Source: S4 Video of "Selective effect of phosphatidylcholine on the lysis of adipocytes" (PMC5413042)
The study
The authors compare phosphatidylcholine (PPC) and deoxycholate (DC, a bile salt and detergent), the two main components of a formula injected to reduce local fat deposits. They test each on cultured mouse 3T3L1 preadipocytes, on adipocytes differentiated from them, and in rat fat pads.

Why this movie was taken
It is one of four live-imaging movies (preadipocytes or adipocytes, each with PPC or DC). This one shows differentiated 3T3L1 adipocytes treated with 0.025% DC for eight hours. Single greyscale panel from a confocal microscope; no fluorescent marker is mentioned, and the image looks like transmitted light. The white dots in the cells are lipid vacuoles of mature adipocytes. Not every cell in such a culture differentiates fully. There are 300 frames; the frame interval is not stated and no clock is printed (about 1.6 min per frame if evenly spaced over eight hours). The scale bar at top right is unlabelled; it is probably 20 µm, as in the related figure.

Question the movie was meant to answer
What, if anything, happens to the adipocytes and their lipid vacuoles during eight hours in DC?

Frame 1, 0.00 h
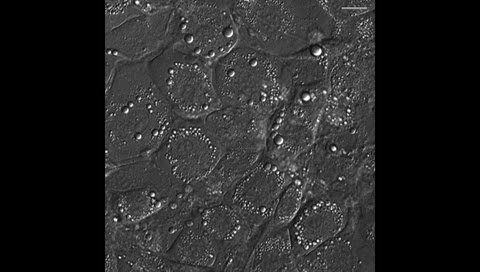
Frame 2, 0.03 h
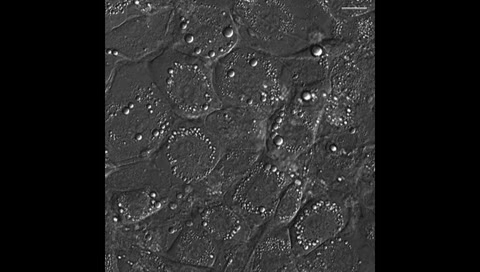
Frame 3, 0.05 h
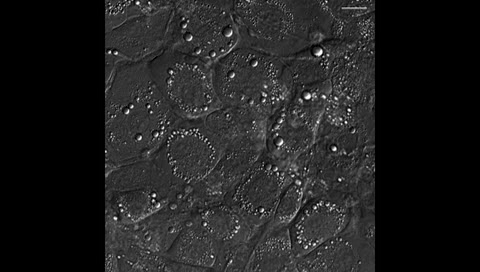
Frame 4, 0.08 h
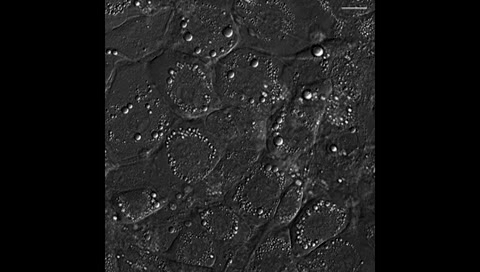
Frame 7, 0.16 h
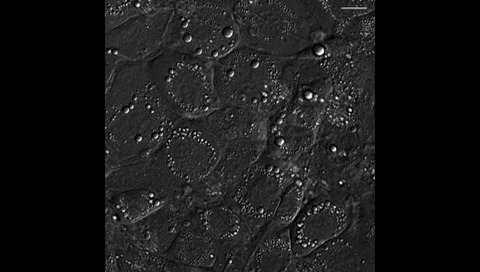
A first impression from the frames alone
Droplet motion seems to stop cell by cell, not evenly across the sheet. Frames: the lower-right cell's droplets settle into a J-shaped string after the step at about 2.5 h, and that string is nearly the same from about 3.3 h to 8 h. The right-hand horseshoe pattern is nearly fixed from about 4.3 h. The right-of-centre and upper cells still shift droplets by several micrometres after 4.6 h and up to 7.7 h. The notes measure an overall slowing but treat it as a property of the whole sheet. Inference: if arrest times differ between cells, a global cause such as cooling is less likely, and a cell-autonomous switch (ATP loss, cytoskeletal gelling or membrane leakage) becomes testable. Immobile droplets in an intact outline could be the first visible sign of sublethal deoxycholate injury.

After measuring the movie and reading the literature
One fat cell freezes abruptly; others keep stirring
In cultured fat cells bathed in the detergent-like bile salt deoxycholate, one of ten tracked cells lost its visible edge between two frames and its fat droplets stopped moving within a few frames, a second stopped over about half an hour, and at least seven kept stirring while slowly calming down; death of the frozen cells is likely but was not tested.

Cause is untested: there is no permeability dye, ATP sensor or vehicle movie. What can be measured is when each cell's droplets stop moving.

Of ten tracked cells in one field, one stops abruptly, one stops over about fifteen frames, one reaches the floor early without a clear step, and seven only slow down. The proposal of staggered, cell-by-cell arrest is therefore right in kind, but rests on two cells rather than on the sheet, and the cells and times need correcting.

The clear case is an upper ringed cell that the first reader did not list. At frames 44-45, about 1.2 h, it changes by 4.45 times its usual amount while the field does not. Droplet motion falls from about 1 um to under 0.2 um per ten frames and stays there. Its outline is lost in the same frame. As a control, equal-sized boxes over the whole field and movie show so large a one-frame change in only 0.08% of 15,345 pairs. The arrested area has the cell's shape, and neighbours keep moving.

The lower-right cell arrests over about 2.5-2.9 h after a local event and focus change. Its edge fades slowly, as it also changed before arrest, so membrane loss is not shown. Its late motion, 0.28 um, equals that of one cell counted as never arrested. The horseshoe is near the floor by 1.3 h, not 4.3 h, and a slope fits it better than a step. Steps also fit two cells that never stop, and the largest local event, at frame 90, is not followed by arrest. Neither measure alone marks death.

For the upper ring the best reading is death by membrane failure, leaving droplets in place. It argues against arrest inside an intact outline in that cell only. Population assays support death: adipocyte viability after 0.03% deoxycholate is about 37-48% at eight hours, with caspase-3 cleavage. Two or three arrests in ten are fewer than this would suggest.

PPC adipocytes also become immobile, 42 of 64 tiles against 9 of 64 in deoxycholate, but single-cell timing fails there. Preadipocytes show none, a weak comparison.

The paper's passages, Figs 1 and 2, and S1 and S2 Figs do not report droplet motion. The nearest paper opened shows movement stopping at permeabilisation in pyroptotic macrophages. What is new is a small, label-free droplet example in deoxycholate-treated adipocytes. The test is the same movie with a permeability dye, an ATP sensor and vehicle.

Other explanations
1. Cell-autonomous arrest in a living, intact cell (ATP loss, gelling), as proposed: about 15%. For: droplets stay in place; lower-right and horseshoe give no clean membrane signal. Against: upper ring loses its edge in the arrest frame.
2. Flattening or focus change with droplets pinned: about 10%. For: lower-right changes focus at frames 93-97, and edges elsewhere fade without arrest. Against: upper ring droplets stay sharp.
3. Global cause (cooling, medium, light): under 5% for the upper ring, as neighbours continue; it could explain all of the shared slow decline and perhaps the horseshoe. Untestable without vehicle.
4. Splice or compression: under 2%; cell-shaped zone, moving neighbours, non-zero differences inside (1.12).

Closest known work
Nearest, PMC5682879 (opened): in single pyroptotic macrophages, cell movement stops coincident with membrane permeabilisation and loss of mitochondrial activity. Same: abrupt single-cell stop of motion with membrane failure. Differs: gasdermin pores, dyes, whole-cell movement. Left as new: only the droplet-based, label-free example in one or two deoxycholate-treated adipocytes, with membrane failure inferred.
PMC6294780 (opened): staged organelle damage before pyroptotic rupture; no droplet arrest in passages read.
PMC8988282 (opened): review, DCA acts as a detergent and rapidly induces necrosis; no live droplet motion in passages read.
PMC3261832 (abstract): PPC and deoxycholate lower 3T3-L1 viability.
PMC7514293, PMC8508806 (abstracts): ATP depletion or myosin II inhibition alters intracellular dynamics in T cells.

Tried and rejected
Uniform slowing as the only process: rejected by the upper ring. Splice at 44-45: rejected. Horseshoe arrest at 4.3 h: rejected; a step at about 1.3 h is not established, as a slope fits better. Edge fading as proof of membrane loss in lower-right: dropped. Step fit or event detector as a death marker: dropped, not specific. Droplet-poor patch beside the upper ring slows around frames 45-50, step 71 against slope 103, but its motion stays above the floor; no claim of spread between cells. Sixfold to ninefold contrast at the end: withdrawn, true for the upper ring and horseshoe but only about 1.4-2.5-fold for lower-right. Arrest-time map gave no output.

